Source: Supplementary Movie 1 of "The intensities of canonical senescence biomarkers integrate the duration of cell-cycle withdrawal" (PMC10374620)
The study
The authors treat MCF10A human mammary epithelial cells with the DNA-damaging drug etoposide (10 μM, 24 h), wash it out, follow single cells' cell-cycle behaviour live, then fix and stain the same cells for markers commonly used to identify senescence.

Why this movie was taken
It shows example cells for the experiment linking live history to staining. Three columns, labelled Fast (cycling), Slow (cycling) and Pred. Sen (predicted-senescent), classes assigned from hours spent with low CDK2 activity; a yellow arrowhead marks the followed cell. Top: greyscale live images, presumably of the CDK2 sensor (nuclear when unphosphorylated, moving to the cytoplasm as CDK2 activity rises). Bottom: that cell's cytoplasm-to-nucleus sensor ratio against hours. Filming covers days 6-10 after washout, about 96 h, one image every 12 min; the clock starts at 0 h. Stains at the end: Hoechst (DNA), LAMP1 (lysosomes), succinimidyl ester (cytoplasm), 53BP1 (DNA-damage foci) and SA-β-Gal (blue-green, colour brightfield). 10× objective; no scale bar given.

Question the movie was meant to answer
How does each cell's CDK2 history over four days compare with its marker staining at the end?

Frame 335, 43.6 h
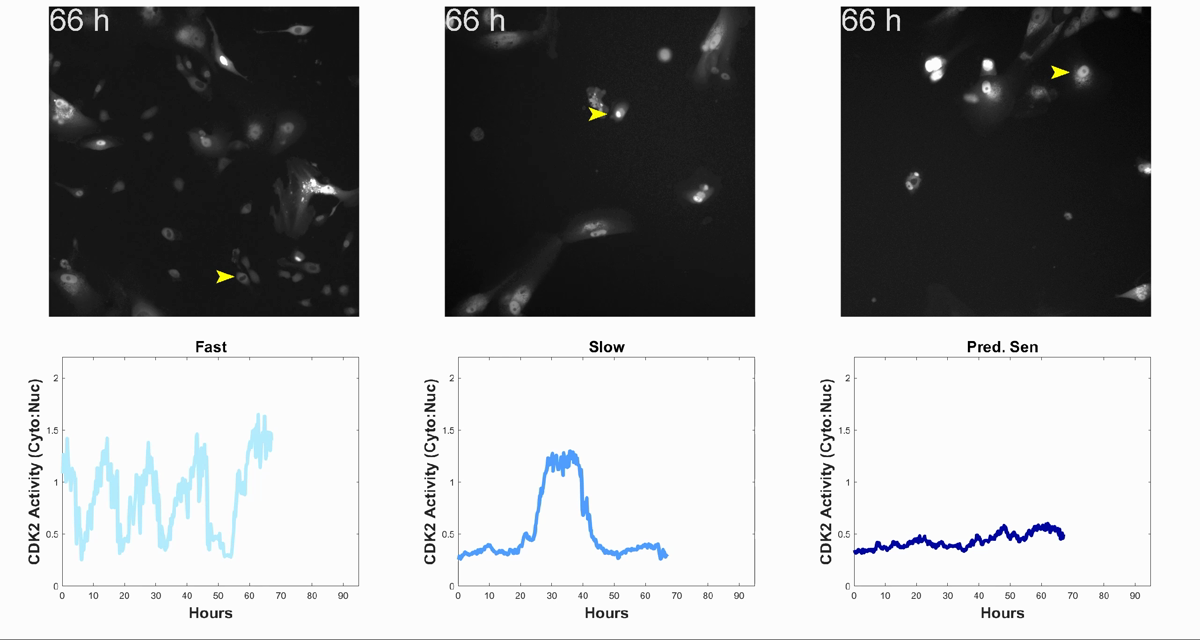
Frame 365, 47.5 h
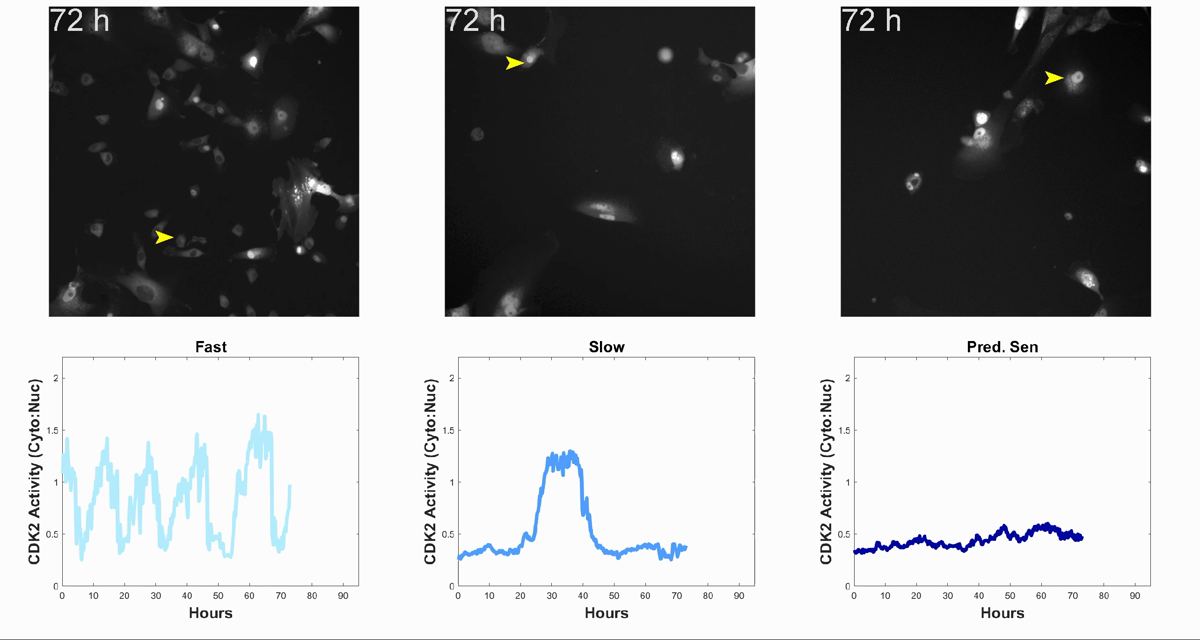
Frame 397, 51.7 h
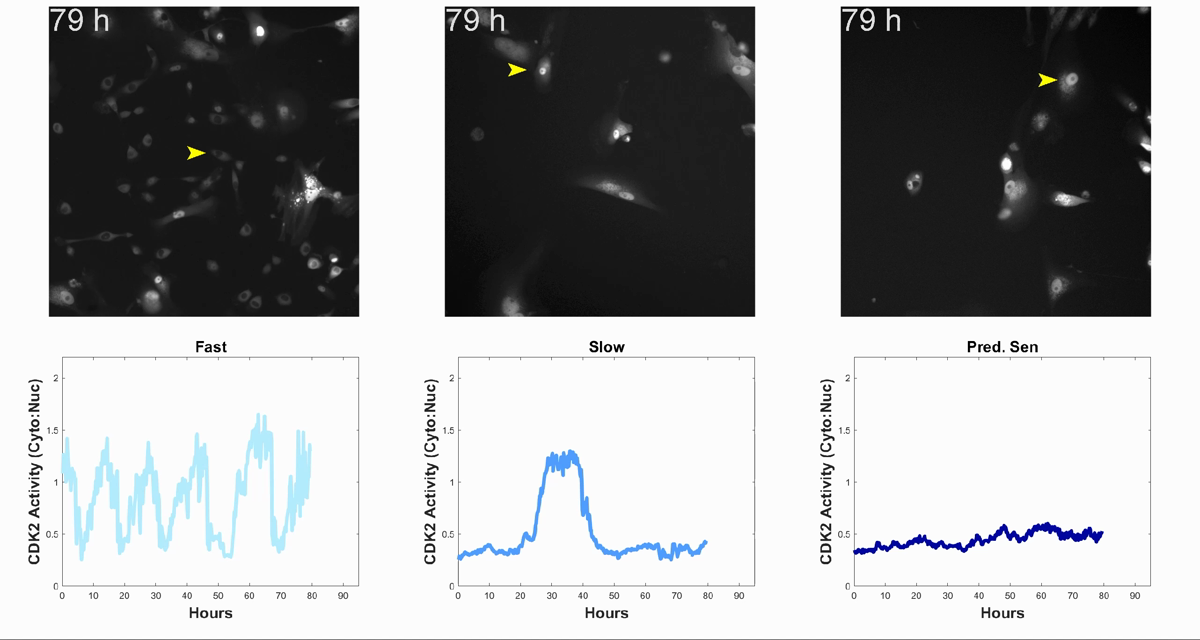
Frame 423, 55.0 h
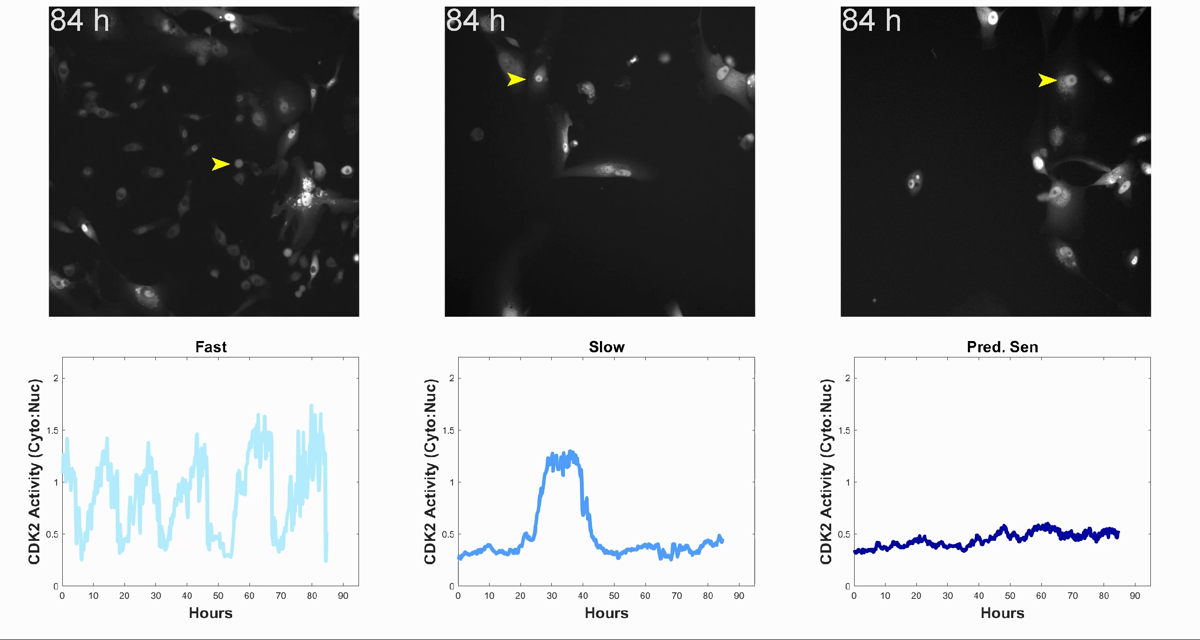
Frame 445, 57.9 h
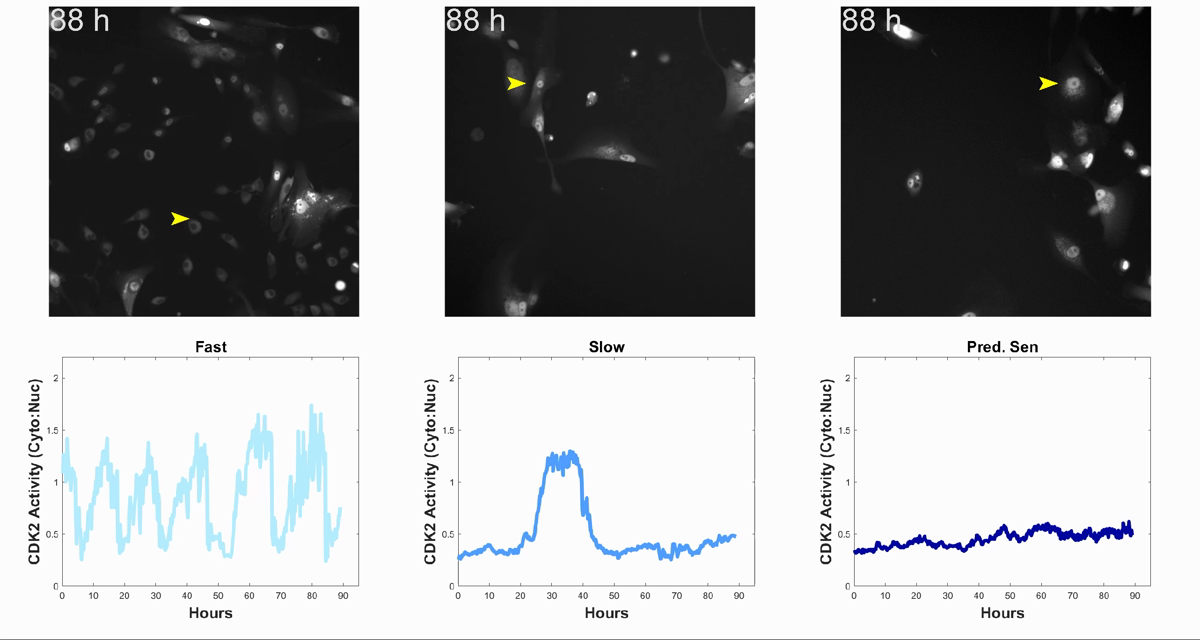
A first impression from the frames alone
The granular perinuclear sensor signal lies where LAMP1 and SA-β-Gal are later found, so the slow CDK2 drift may partly be lysosomal signal. Seen: as the ratio drifts from about 0.33 to 0.6, a granular halo persists on one side of the nucleus. After fixation, LAMP1 and the dark SA-β-Gal crescent occupy about the same side. Known: long-arrested cells can accumulate autofluorescent lysosomal material, and some fluorescent proteins survive in lysosomes. Inference: part of the cytoplasmic signal could be lysosomal fluorescence or undegraded sensor, raising the cytoplasm-to-nucleus ratio without kinase activity. This could explain why the cell passes about 0.5 without switching, although the slow cell switched from near that level. It would also make the halo a possible live hint of lysosome build-up.

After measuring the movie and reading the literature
Lysosome-side glow may inflate a CDK2 reading
In a long-arrested cell, much of the glow counted as "cytoplasmic CDK2 sensor" lies where lysosomes are later stained, which may raise the apparent CDK2 level, but the glow was there from the first hours and does not track the slow upward drift.

What could not be tested comes first. The movie has no sensor-free cells, no live lysosome dye and no CDK2 inhibition, so the cause of the signal is untested. The one causal prediction that could be checked, that the halo grows with the drift, came out against.

The CDK2 sensor leaves the nucleus as CDK2 becomes active, so an inactive cell should show a bright nucleus and a dim, smooth cytoplasm. The followed predicted-senescent cell instead carries a granular cloud on one side of its nucleus. After fixation, LAMP1 and the SA-β-Gal crescent lie on that side. The last live image agrees with LAMP1 (Spearman about 0.88) and SA-β-Gal (about 0.80), but not with the general protein stain (about 0), and no rotation of the LAMP1 or SA-β-Gal image does better, though the best come close. The observation is real.

Ten SA-β-Gal-rich cells could be measured in the last live frame. In 10 of 10, the part of the perinuclear ring clear of SA-β-Gal reads lower than the whole ring (median 0.15 against 0.39); in 7 of 10 this also exceeds random rotation and the asymmetry of the protein stain. Six of 37 SA-β-Gal-poor cells pass the same criteria. So the lysosome-rich side contributes much of the low reading, but in three of ten cells thick cytoplasm explains it equally well. A brightest-half ring, as in an earlier MCF10A CDK2 paper, favours such a cloud.

That the light is sensor remnant is inference, from a tag named for a related line, known mCherry survival in lysosomes, and a small correlation with sensor level. Pigment remains possible.

The second half of the idea fails. The ratio climbs before 63 h and is flat in the flagged frames. The cloud is already bright at 6 h and does not track the ratio (rho -0.12). Spreading could change how the ring samples it, but my automated rings did not reproduce the published curve. The slow cell ends near 0.5 without switching again, so that comparison is weak. All values stay under the 0.8 cutoff, and the authors' longest-arrested cells remain low while LAMP1 is high, so their classes are not threatened.

The source paper shows LAMP1 with SA-β-Gal; I found nothing on the sensor in lysosomes. The warning is in print: PMC7213986 says an mCherry kinase reporter in this cell line can accumulate in lysosomes and add background to the ratio. What is left as new is the same-cell map in a few damage-arrested cells.

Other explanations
1. Thick perinuclear cytoplasm, ER or Golgi holding ordinary sensor: 0.25. For: widefield 10x, vacuoles excluded (10); NHS asymmetry matches or exceeds live in 3 of 10 SA-β-Gal-rich cells (37). Against: NHS does not follow the halo in the followed cell (15, 30). Caveat: SA-β-Gal precipitate may dim NHS, and its stain bleeds into GFP (5, 19), so NHS is an imperfect control.
2. Lipofuscin autofluorescence as main source: 0.15. For: reported in senescent cells (34). Against: weak evidence that brightness follows sensor, not SA-β-Gal (30).
3. Real weak CDK2 activity behind the drift: 0.3; not separable here.
4. Drift from spreading, falling nuclear signal, or ring and segmentation noise: 0.5. For: nuclear signal falls and nuclear area grows in the later half (11). Against: my automated ring ratios, and 1/nuclear signal, did not correlate with the published trace (r -0.15 to 0.06).
5. Sensor bleed-through into the LAMP1 image: unlikely in this cell, whose sensor-bright nucleus is a hole in LAMP1 (2, 8); SA-β-Gal agrees independently.

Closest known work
Nearest: PMC7213986 (opened, 32). Same: an mCherry nuclear/cytoplasmic kinase reporter, MCF10A, stated to accumulate in lysosomes in some conditions and add background to the ratio. Differs: CDK4/6 reporter, its CDK2 sensor is mVenus, no LAMP1 or SA-β-Gal map in the passages read. Left as new: same-cell overlap with LAMP1 and SA-β-Gal in 7 of 10 SA-β-Gal-rich etoposide-treated cells, and a rough size of the effect.
PMC5608403 (opened, 31): MCF10A CDK2 pipeline using the mean of the top 50% of a perinuclear ring, which favours a bright halo; mVenus sensor. Whether the present paper used the same ring is inferred ("as previously described").
PMC9385206 (opened, 33): RFP resists proteolysis and accumulates in lysosomes under basal conditions.
PMC3931630, PMC10085801 (opened, 22, 23): mCherry persists, and is cleaved free, in lysosomes.
PMC6376004 (opened, 34): senescent-cell autofluorescence follows SA-β-Gal.
PMC9577959 (abstract only, 35): more lysosomal mass and autophagy in senescent cells.

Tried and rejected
Automated ring tracking: nucleus and halo merged in many early frames (9); in the cleaner later half the ratios did not follow the published trace (11). Hand-placed points were used instead (15).
Pixel correlation across cells: LAMP1 exceeded NHS in 7 of 10 and SA-β-Gal exceeded NHS in 6 of 10 SA-β-Gal-rich cells, so it is suggestive only (21).
Half-ring test as proof of specificity: 6 of 37 SA-β-Gal-poor cells also pass all three criteria, and these are mostly small, dim cells of the fast panel where registration is weaker, so the two groups are not well matched (37).
"Fails to switch at 0.5": the slow cell averages 0.46 at 20-24 h then 0.79, but is again at 0.5 at 92-95 h without switching before filming ends; 0.5 is not a firm threshold (30).
Granule-by-granule matching: not attempted at 10x across the fixation gap.

